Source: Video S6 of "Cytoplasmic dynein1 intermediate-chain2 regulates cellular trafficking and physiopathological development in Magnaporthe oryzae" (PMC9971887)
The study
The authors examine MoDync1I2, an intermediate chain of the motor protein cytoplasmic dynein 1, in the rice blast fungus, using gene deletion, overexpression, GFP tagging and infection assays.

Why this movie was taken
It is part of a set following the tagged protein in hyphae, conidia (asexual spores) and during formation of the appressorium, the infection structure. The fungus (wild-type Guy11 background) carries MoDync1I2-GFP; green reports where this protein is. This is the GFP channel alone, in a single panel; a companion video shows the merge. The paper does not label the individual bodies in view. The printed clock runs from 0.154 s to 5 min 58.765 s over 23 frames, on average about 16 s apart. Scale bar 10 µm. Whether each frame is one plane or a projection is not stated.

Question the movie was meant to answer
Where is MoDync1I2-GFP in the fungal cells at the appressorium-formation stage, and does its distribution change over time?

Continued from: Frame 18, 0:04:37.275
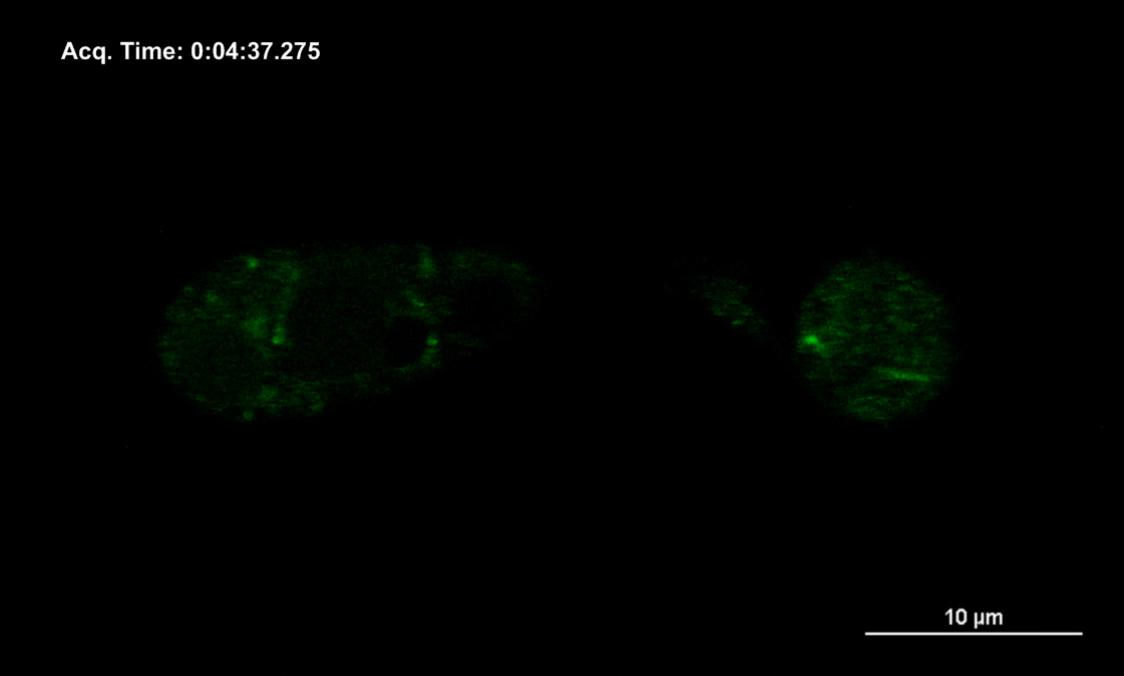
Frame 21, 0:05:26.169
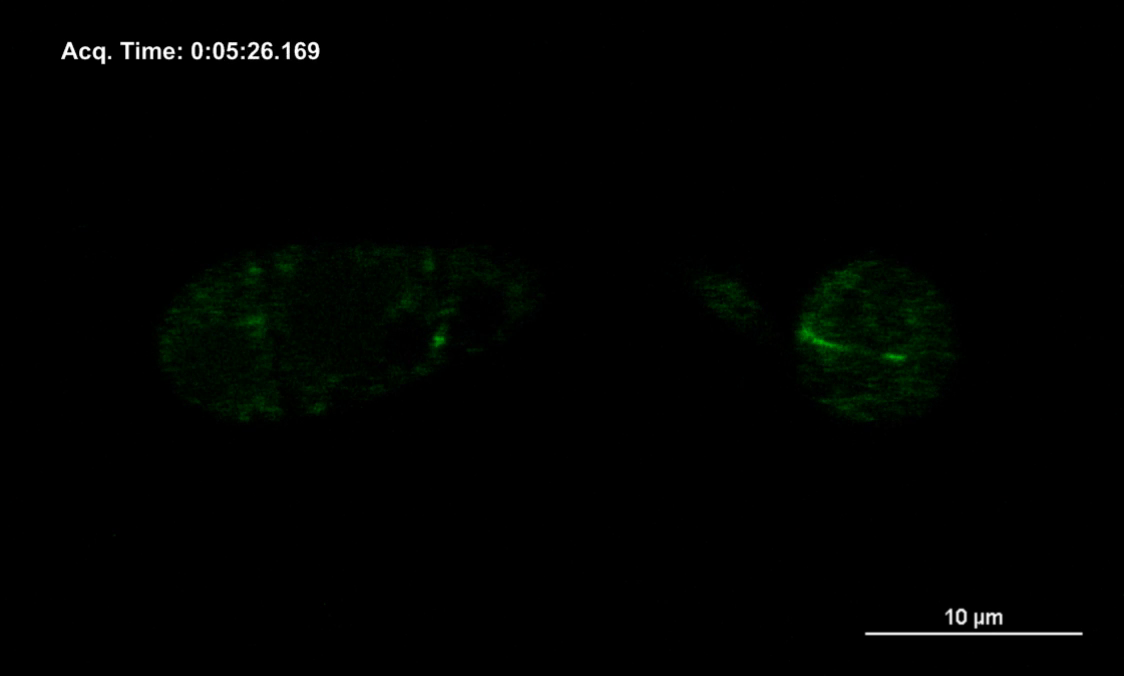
MoDync1I2 in the appressorium now marks what looks like a track running inward from the recurrent germ-tube-facing site. That site is compact at 4:53, grows a short inward tail by 5:09, and by 5:26 gives way to a filament about 2 µm long. Meanwhile the far-side streak contracts to a spot that ends about 1 µm farther inward, almost in line with the filament, with faint signal between them; together they span about 5 µm of the 7 µm cell. Other work found dynamic, curved microtubules forming net-like arrays in rice blast appressoria [PMC10932144]. Motors spreading from a loading site along one would explain this best, but a tubular organelle, or a body moving during the scan, could draw the same line. The tagged protein alone cannot show which way the motors walk.

In the conidium, the end-cell patch at the far septum persists though dimmer, while the middle-cell row is lost, as expected if the two are separate structures. A cortical focus in the end cell near that septum flares at 4:53 and drops back by 5:09. Weaker puncta occupied the same place at 2:59 and 3:48, so this is another recurrent site. Beside the small signal-poor body, the septum-facing site dims and brightens again, suggesting recurrent recruitment there too. No protein is seen crossing from the germ tube.

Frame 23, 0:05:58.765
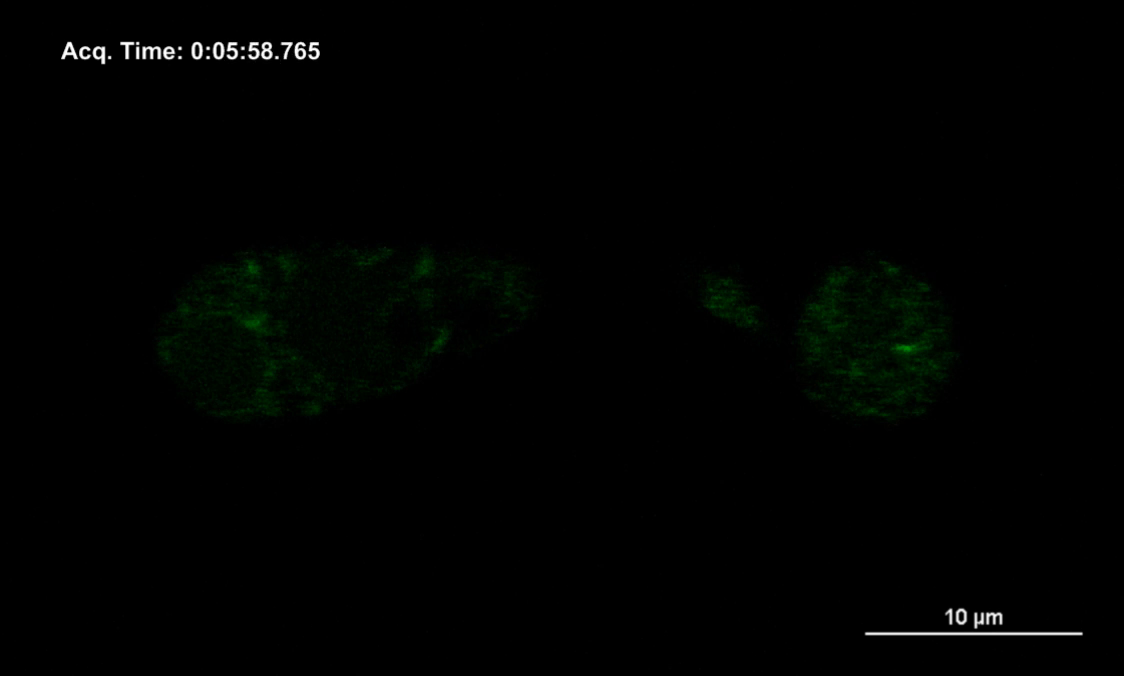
MoDync1I2 is leaving the appressorium's track from the cortical end first, while its inner site persists. By 5:42 the germ-tube-facing site has dimmed to a broad patch, and the line is clearest where it joins the inner spot. By 5:58 the line and cortical patch have merged into the diffuse pool, leaving a streak about 1 µm long that has shifted less than 1 µm toward the far side. Motors running inward toward a microtubule-organizing centre would fit, as would detachment along the way or the track tilting out of focus; the whole cell dims by about 15% in this last step. The inner spot's slow shift suggests a tethered site more than a motor making a sustained run.

In the conidium, the end-cell patch at the far septum keeps its brightness and place while the cell around it fades, one of the two steadiest sites. The other is a weak punctum where the middle cell's wall nears the second septum, present throughout. The site beside the small signal-poor body dims but stays.

Over six minutes, the protein redistributes locally between cortical, septal and filamentous sites. In-plane signal falls by about 45% in the conidium and 35% in the appressorium. An ungerminated conidium filmed at the same pace in a companion movie loses about a third, so bleaching probably explains most of this. No transfer between the cells is visible.

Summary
Cytoplasmic dynein carries cargo toward microtubule minus ends, and MoDync1I2-GFP shows where one of its subunits gathers, not whether the motor walks. In this germinated conidium and its appressorium, the subunit forms a diffuse pool plus local concentrations with different lifetimes. Most bright cortical foci lasted one or two frames (0:00 to 1:21, and again at 2:26 and 4:53). A patch on the end-cell side of the far septum stayed within about 0.8 µm in all 23 frames, as did a weaker punctum at the middle cell's wall near the other septum. A row on the middle-cell side of the far septum was clear only from about 1:38 to 4:37. The appressorium cortex facing the germ tube repeatedly lost and regained signal from about 1:21 to 5:26. A filament then ran inward from it at 5:26 and faded to a short inner streak by 5:58. In the conidium, protein bordered signal-poor bodies, probably organelles. Binding, release and transport could explain this turnover, but drift through focus could contribute. No protein was seen passing between the cells.

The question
The movie answers this partly. MoDync1I2-GFP lies in the cytoplasm of the conidium, germ tube and appressorium, with concentrations at the cortex, at the far septum and beside signal-poor bodies (0:00, 0:49, 2:10, 3:48). A companion transmitted-light view of the same cell confirms these cells and both septa. The local distribution changes: bright cortical foci come and go, while the far-septum patch remains at 3:48 and 5:58. The appressorium's filament at 5:26 has shortened to a streak by 5:58. Mean signal falls about 45% in the conidium and 35% in the appressorium. An ungerminated conidium filmed at the same pace loses about a third, so bleaching probably dominates, and the small difference between cells does not show transfer. It may also explain why strong foci are scarcer late on. Sampling every 16 s cannot reliably follow individual bodies, and microtubules and organelles are unmarked.

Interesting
1. The appressorium's germ-tube-facing cortex refills repeatedly, then a filament runs inward (5:26). It could be a loading site for microtubule transport; in other filamentous fungi, dynein gathers at plus ends before carrying endosomes away [PMC9802684]. Recurrence is fairly secure; the track is a guess. Rapid volume imaging with tagged tubulin and early endosomes, then microtubule depolymerization, would test it.

2. The patch on the far septum sits about halfway across the conidium, where a septal pore would be expected. In the companion movie of an ungerminated conidium, similar lasting patches lie mid-septum, and filaments extend from them toward the cortex. In Aspergillus nidulans, septa hold microtubule minus ends, and activated dynein relocates there [PMC9802684]. An organizing centre is therefore a good candidate, though still unproven. A wall stain and a γ-tubulin marker would locate it; photobleaching recovery would show whether its molecules exchange.

3. Protein repeatedly collects at the septum-facing edge of a 2 µm signal-poor body (3:48, 5:58). It lacks the sharp relief of nearby small granules in transmitted light, so a lipid body looks less likely than a vacuole or a nucleus with dynein at its envelope or spindle pole body. Exclusion is clear; identity is uncertain. Nuclear, vacuolar and lipid markers would distinguish them, and dynein disruption would test whether its position depends on the motor.

